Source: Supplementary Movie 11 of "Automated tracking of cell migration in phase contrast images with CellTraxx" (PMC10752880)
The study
The authors present CellTraxx, free software that finds unlabelled cells in phase contrast time-lapse images by their darker nuclear region and links them from image to image, and test it on several human cell lines and migration assays.

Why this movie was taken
It belongs to the tests on different cell lines. PC-3 cells (human prostate adenocarcinoma, from a bone metastasis) migrate randomly after sparse seeding in a 96-well ImageLock plate; no treatment is stated for this movie. Single panel, Incucyte S3, 10X objective, every 10 min for 10 h (61 frames, no printed clock). The grey image is phase contrast, with no fluorescent label. Coloured dots and lines are software overlays: a dot marks an object currently in a valid track, the line its path so far; colours only tell tracks apart. The thin rectangle is probably the border of the analysed region (not explained in the paper). The same recording was also analysed with flat-field correction, an option for uneven static background; here it is off. Scale bar 100 µm.

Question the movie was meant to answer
What does the software track across the field, and how, when flat-field correction is not used?

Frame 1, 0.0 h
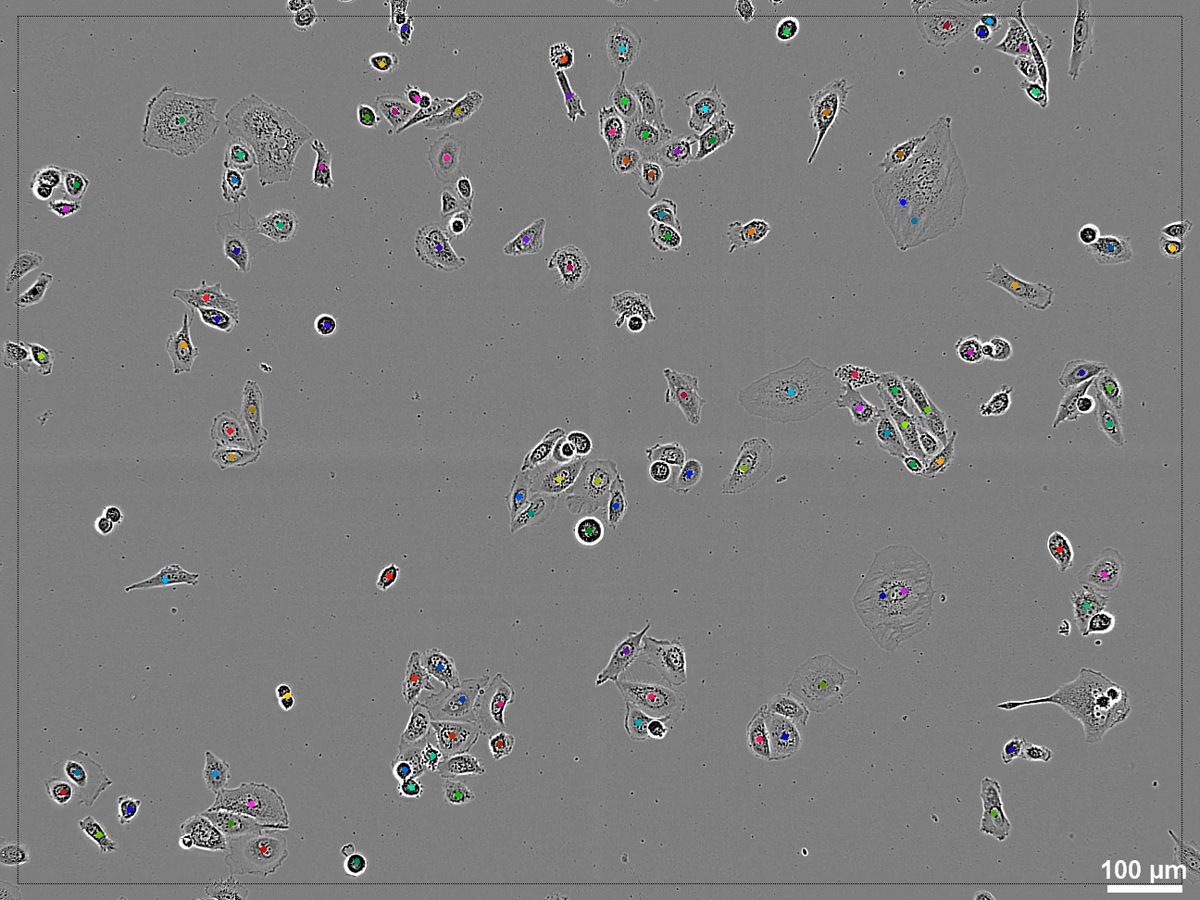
PC-3 cells, a prostate cancer line from a bone metastasis, crawl as individuals on the well bottom. In such cells, actin polymerisation generally pushes out a thin lamella, integrin adhesions grip the substrate, and actomyosin contraction pulls up the rear. With open space and no wound or stated attractant, direction should depend mainly on each cell's own changing polarity and on collisions, and the movie probes whether unlabelled cells can be followed through this.

The population is already attached but very mixed. Many cells are spread or elongated with ruffled margins, and one near the lower right carries a long, thin process, probably a retracting tail, though a single frame cannot give its direction. Others sit in small loose groups, perhaps siblings or cells that settled together. Compact, bright-rimmed round cells have little substrate contact; they could be mitotic, weakly attached or dying. A few very large, flat cells, two of them carrying two dots, may be multinucleate, although overlapping neighbours could look similar.

Most dots sit on the dark nuclear region, but some small round bodies are also marked, while several cells, including a large spread one, have none. Dots therefore do not equal a cell count. No paths exist yet, so motility cannot be judged.

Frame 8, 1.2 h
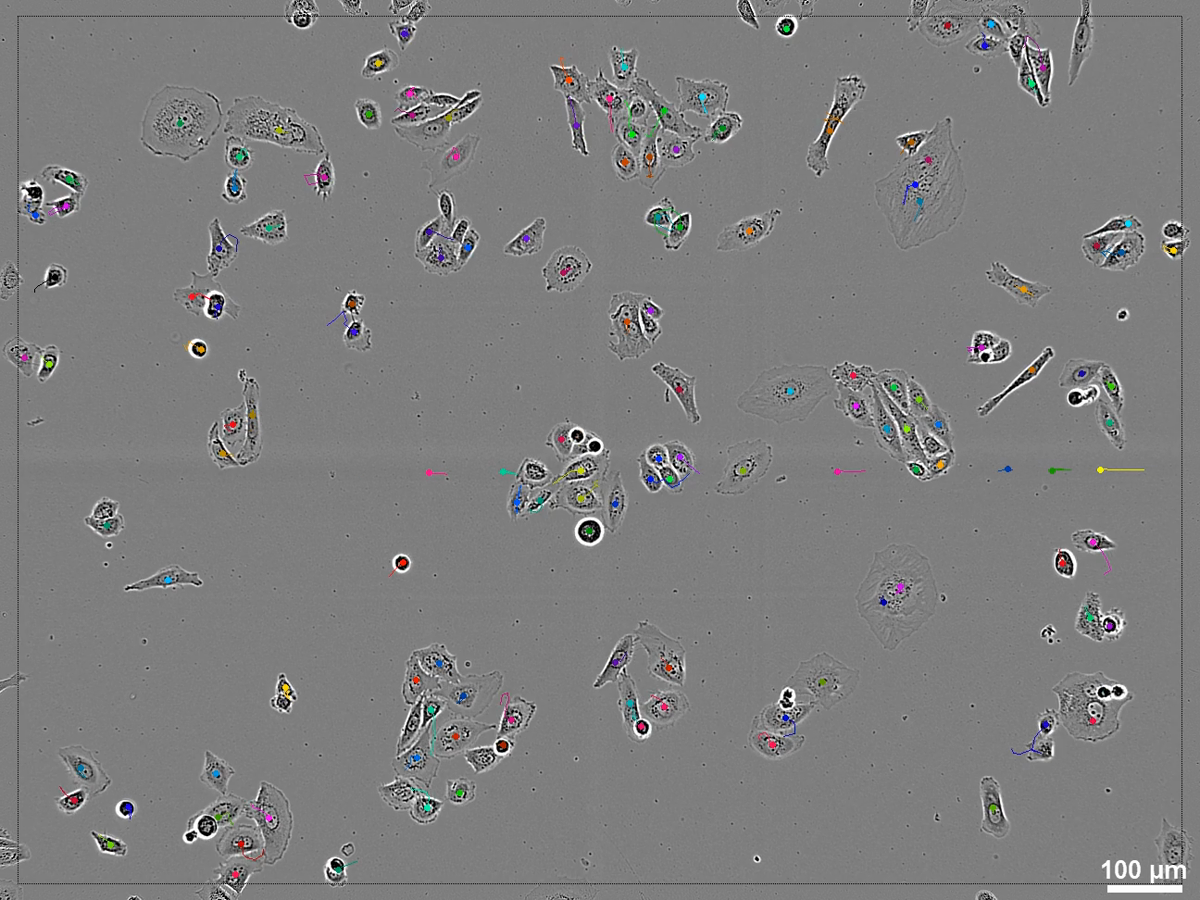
Many of these cells are dividing as well as crawling. The isolated round cell left of centre pinched into two by about 0.7 h, and both daughters are now flattening and gaining their own dots, so it was mitotic rather than dying. Small round pairs beside other spread cells also re-spread, probably after division. Two previously elongated cells on the left have rounded up; the first, round since 0.2 h, is pinching at 1.2 h, so the second may be entering mitosis too. The large round cell below the central group stays unchanged and unexplained.

The cell with the long process at lower right pulled it in abruptly between 0.7 and 0.8 h. This supports the retracting-tail reading: rear adhesions probably let go under actomyosin tension. Another cell at right stretched into a thin spindle. The wedge-shaped giant cell at upper left drew in one corner and stretched sideways, while the other giants barely shifted. A touching pair below the upper central group has circled most of a turn around its shared centre, so its motion is rotation without travel.

About six new tracks, the first from 0.2 h, lie on cell-free substrate along one horizontal band, most drifting one way but at least one the other. These are not cells; uncorrected background shading probably passes as dark nuclei, so their motion must not be counted as migration.

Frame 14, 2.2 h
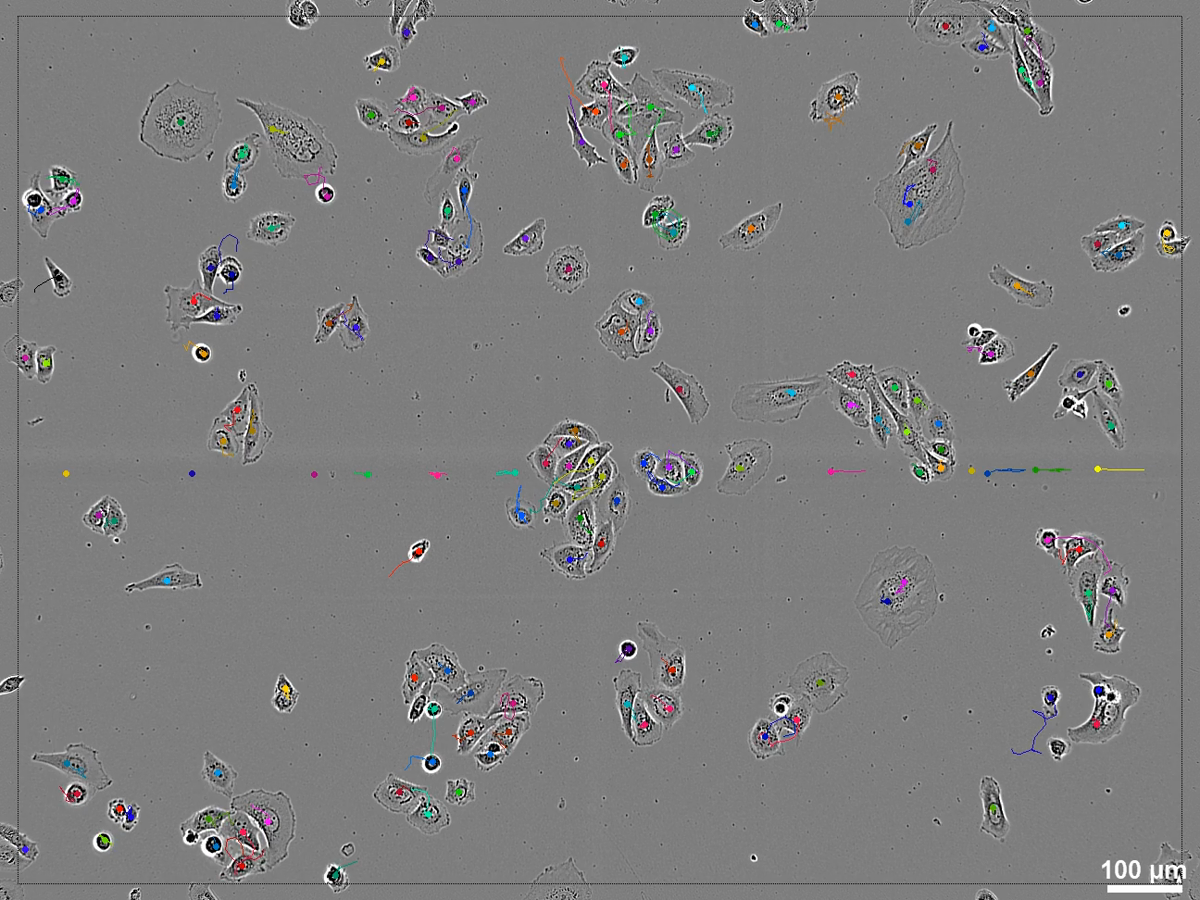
The population keeps dividing, and the large round cell below the central group proves to have been mitotic: by 1.3 h it had cleaved into what look like three lobes, and three spreading cells now occupy its place. This suggests a tripolar division, known in cancer cells with extra centrosomes, although a hidden neighbour cannot be excluded. The bright round pair above that group has also flattened, as daughters do when they rebuild adhesions. Several other spread cells, including one beside the wedge-shaped giant cell and two in the lower group, rounded up, probably to enter mitosis.

Migration remains uncoordinated. One small cell ran roughly 70 µm out of its group along a large neighbour's edge, mostly after 1.5 h. The long dumbbell-shaped cell at upper right narrowed its rear to a tail, then became compact by 2.0 h, fitting rear release under contraction.

The false tracks have multiplied along the cell-free band, now nearly to the opposite border.

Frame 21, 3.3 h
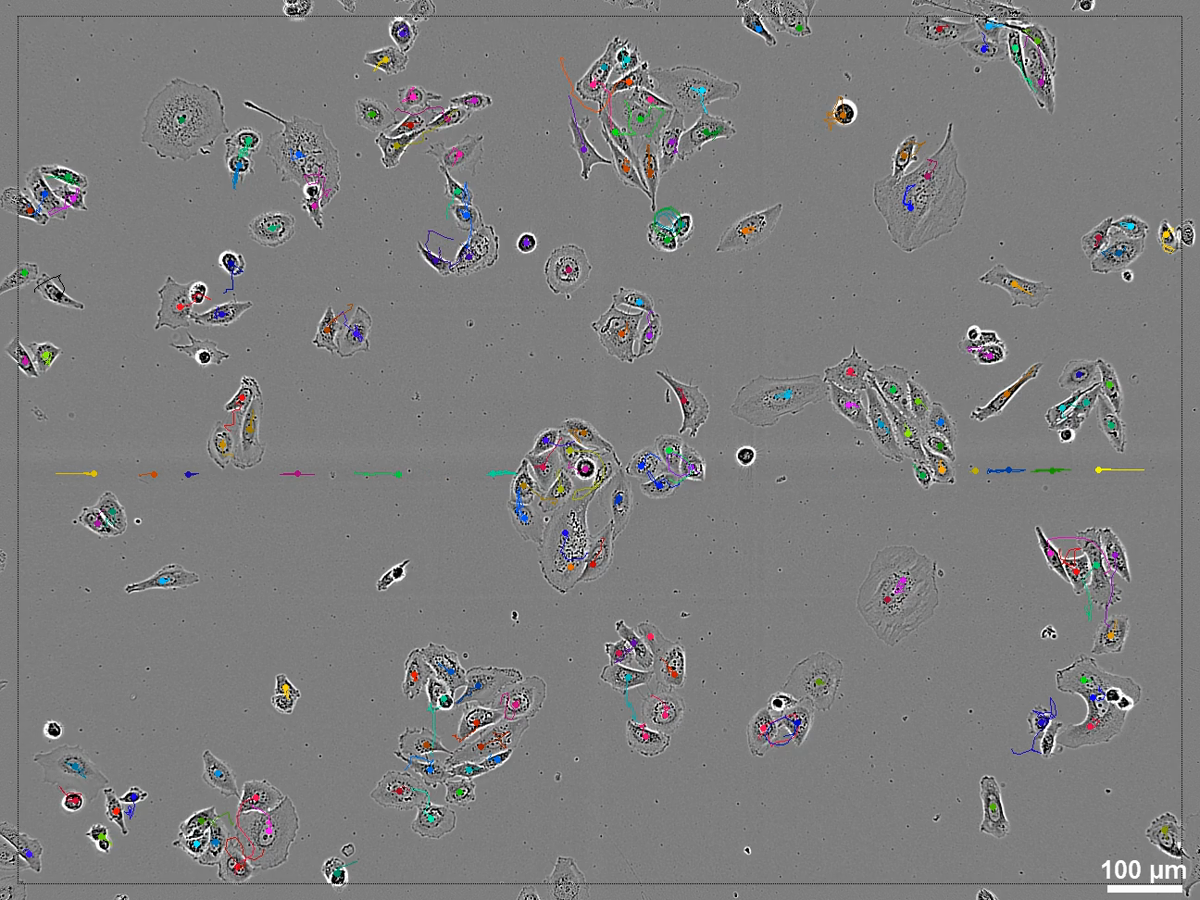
The population keeps cycling between adhesion and division, and the apparently tripolar division is being partly undone. The boundary between two of its three daughters dissolves from about 2.5 h, and since 2.8–3.0 h they have looked like one large granular cell, while the smallest sister stays separate. Sister cells rejoining after incomplete cytokinesis is the likely reason, although overlap could hide a border.

Elsewhere, the round cell under the wedge-shaped giant cell cleaved around 2.7 h, and the one above the lower central group around 2.5 h; the latter's daughters have already re-spread. Meanwhile four spread cells became bright balls, one inside the central group by 3.0 h and three isolated ones by about 3.2–3.3 h. They are probably entering mitosis, when cells generally dismantle adhesions and stiffen their cortex.

The wedge-shaped giant cell is now polarised: its body shifted away from its narrow end, which thinned into a long tail still holding the substrate. The small solitary cell below the band, which had become a doublet at 1.5 h, now looks like a round body riding on an elongated one, probably two overlapping daughters; its track was lost near 2.7 h.

The false tracks keep running both ways along the band, and some have vanished, which fits background better than migration.

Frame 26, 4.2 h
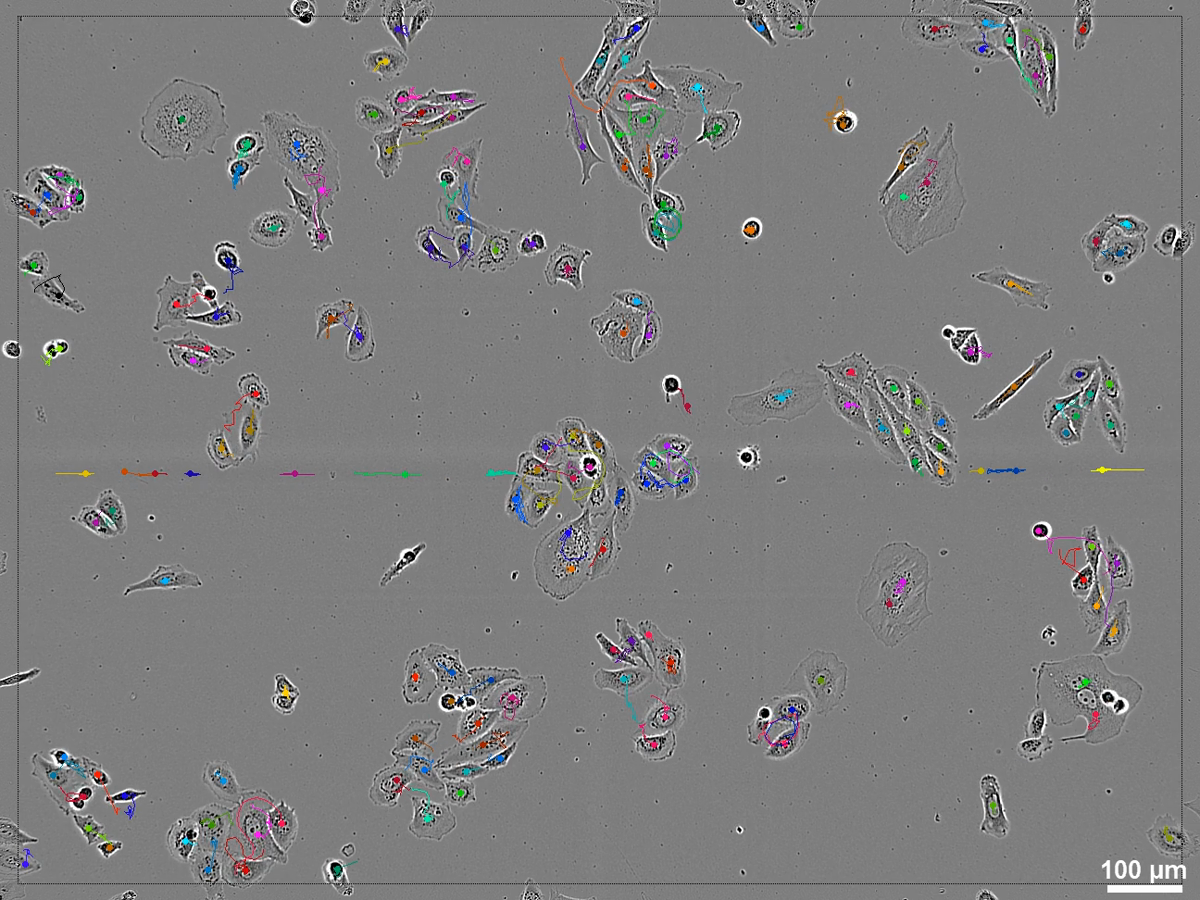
The cells keep giving up their spread shape to divide. Two neighbours at the left border rounded together between 3.3 and 3.5 h, and one is already a doublet; such synchrony suggests they may be sisters. The balls below the upper-left group and in the lower central group also look cleaved, supporting the mitotic reading. The ball inside the central group, round since 3.0 h, remains single.

New rounding is often abrupt. The crescent cell beside the central group and a spindle in the right-hand group both became balls between 4.0 and 4.2 h, each shifted toward its former narrow end. Adhesions probably failed elsewhere while the tip held, so the contracting cortex pulled the body there. Mitotic entry is likely but unproven.

The wedge-shaped giant has retracted its tail, as rear release predicts. The large concave cell at lower right filled its hollow with thin lamella after 3.8 h, probably by actin-driven spreading. The isolated dark spindle at right shortened and re-lengthened with little net travel, so shape change need not mean migration. Two small cells beside the concave one lost their track but remain.

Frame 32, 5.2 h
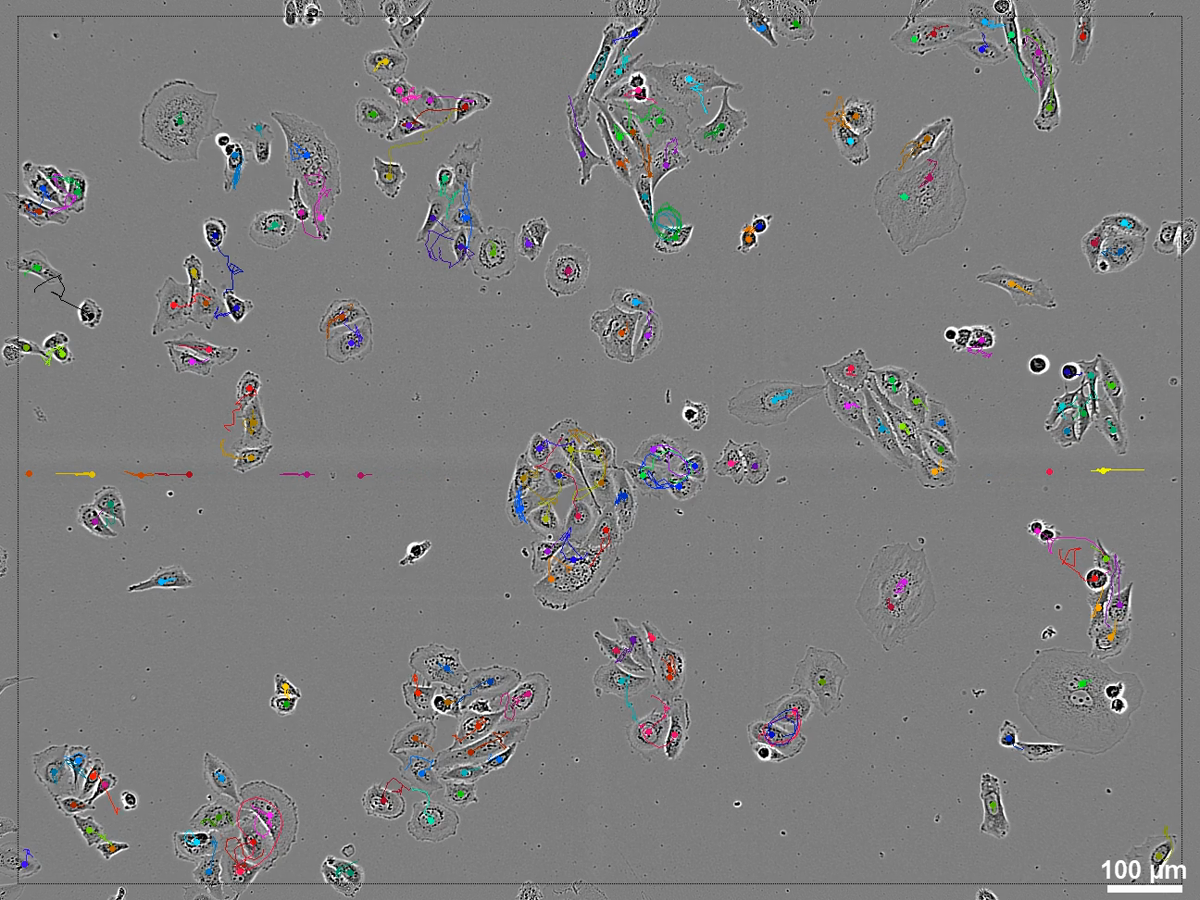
Mitosis now accounts for most of the rounding. The oval neighbour of the crescent cell, a ball since 3.3 h, had become two spread cells side by side by 4.7 h, and the right-hand spindle that balled up by 4.2 h was a doublet by 4.8 h. The crescent cell itself has not visibly cleaved: its ball drifted, turned irregular around 4.8–5.0 h and now has a flat body beside it, so its fate is open. Two isolated balls above also gave pairs by 5.2 h. A cell in the upper central group rounded by 4.5 h and is now a doublet. The long-lived ball inside the central group flattened by about 4.8 h, probably after dividing, though crowding hides its daughters.

The dark spindle at right collapsed into a ball by 5.0 h, possibly entering mitosis.

The concave giant is now an almost circular disc, its lamella extended nearly all round, with two nuclei side by side, so it is at least binucleate. Such symmetric spreading suggests weak front-rear polarity, so it barely travels. Two crescent-shaped neighbours left of centre curled around each other with little net migration.

Several false band tracks vanished and others appeared.

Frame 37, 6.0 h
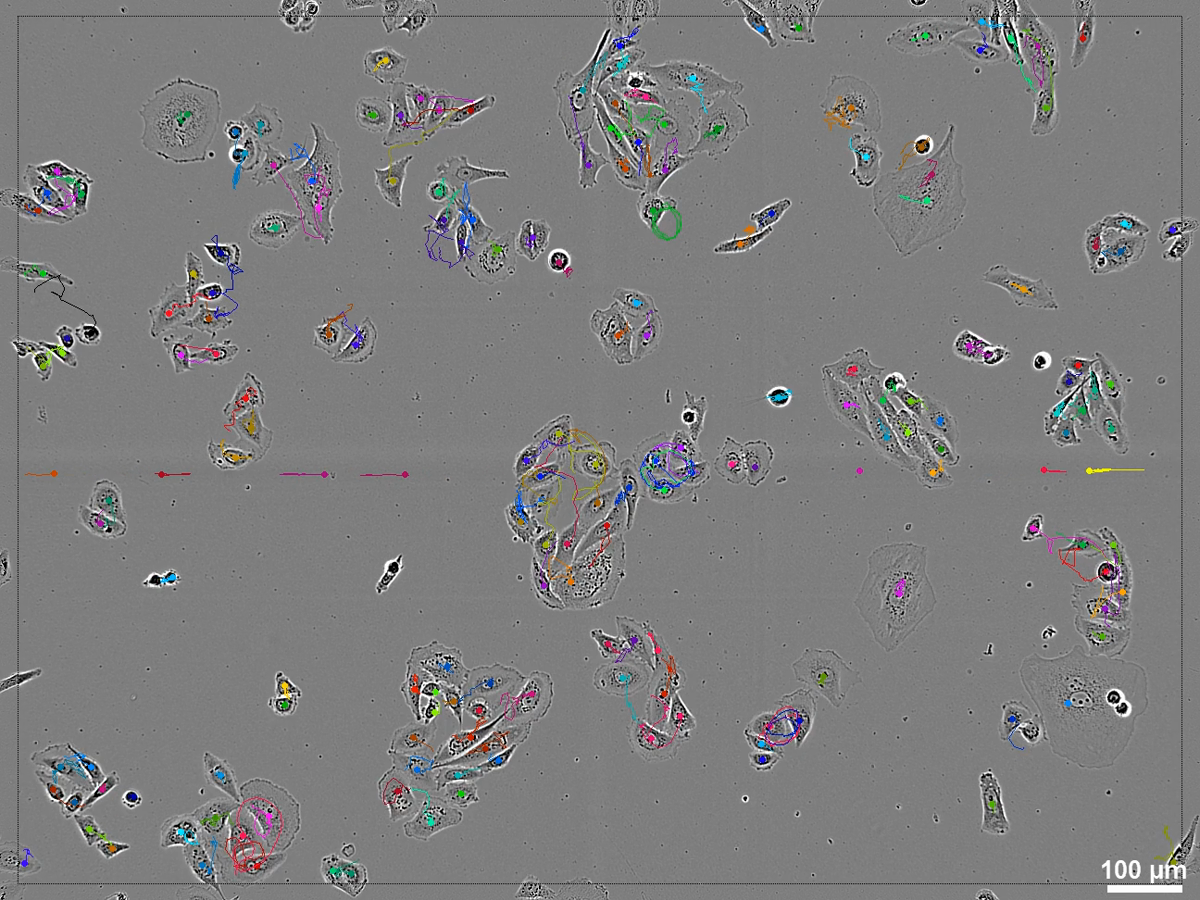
Rounding and division still run alongside crawling. The isolated elongated cell at left balled up by 5.3 h and is now a cleaved doublet, supporting mitosis. The large cell with a tail beside the right-central group narrowed to a spindle by 5.8 h and is a ball at 6.0 h; the solitary flat disc right of the upper-left groups followed the same course, and the small cell beside the upper-right giant also rounded. These three are probably entering mitosis, but none has cleaved. The bright pair right of the upper central group has re-spread into two aligned spindles, rebuilding adhesion after division.

A small cell beneath the wedge-shaped giant crawled about 70 µm along its edge, mostly before 5.8 h. The two curled neighbours left of centre pivoted part of a turn and swung back, so they turn more than travel. The pair circling below the upper central group has come apart: one partner joined the group by 5.3 h, yet the other keeps circling in the same direction, so its turning does not need the partner and probably reflects its own persistent, curved polarity.

Nearby, the pale flat cell at the top of its small clump pulled free of a neighbour by 5.3 h, then spread and lengthened. It is a whole cell that the software dropped, not a fragment.

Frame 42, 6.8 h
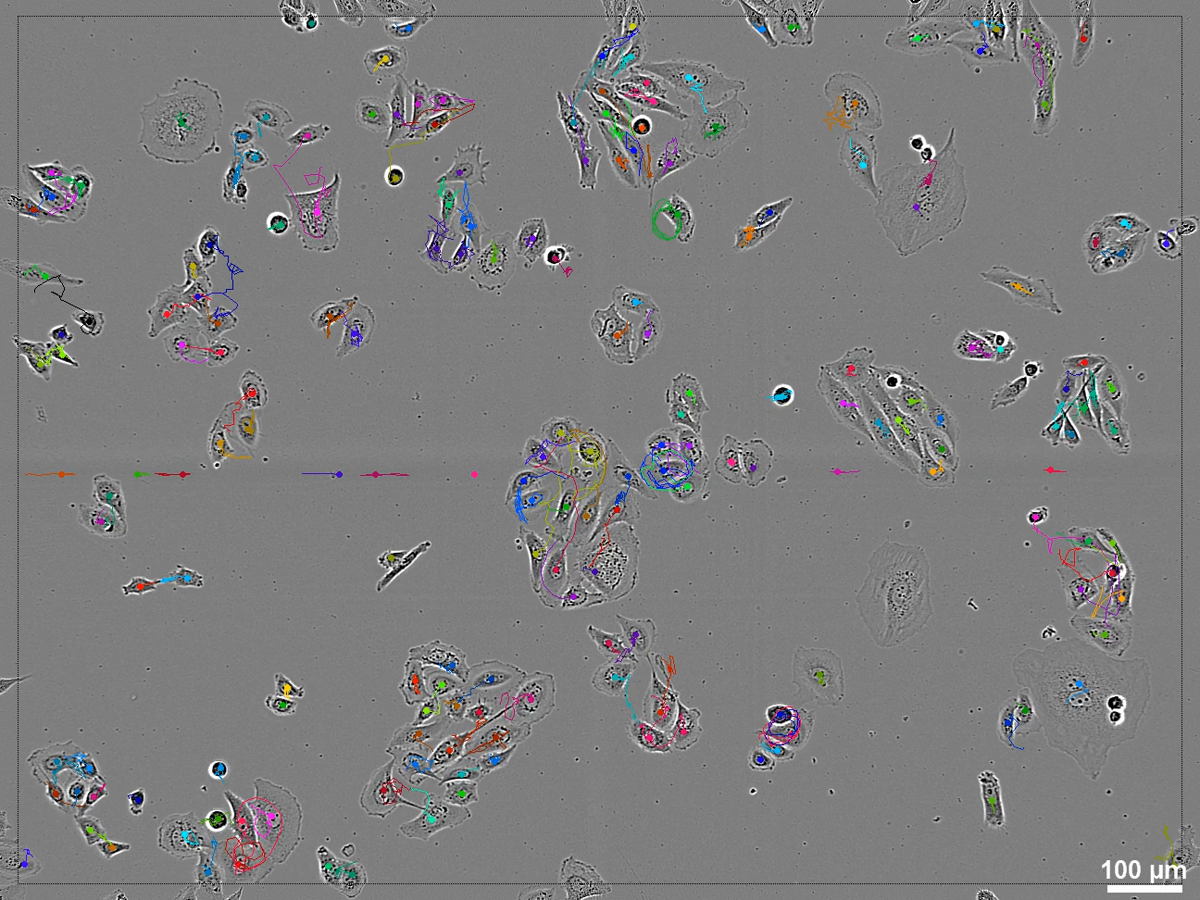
The cells continue to enter and leave mitosis out of step. The ball beside the upper-right giant has cleaved into a doublet by 6.8 h, confirming its mitotic reading. At left, the isolated doublet has become two spindle-shaped daughters about 50 µm apart, suggesting that renewed adhesion and opposing protrusions drew them apart. The ball beside the curled central-right cluster has also spread into what look like two cells.

Four more cells rounded up, probably for mitosis: one below the upper-left giant by 6.5 h, one under the upper-left row by 6.8 h and two at lower left, by 6.3 and 6.7 h. One of the circling pair at lower right is rounding too.

Rounding is not always mitosis, though. The isolated ball near the right-hand group extended two opposite arms from 6.3 h, then drew them in; a spread body and a small round one remain, so division is unresolved.

The flat giant below the band lost its dot by 6.8 h but is otherwise unchanged, a detection failure rather than cell loss.

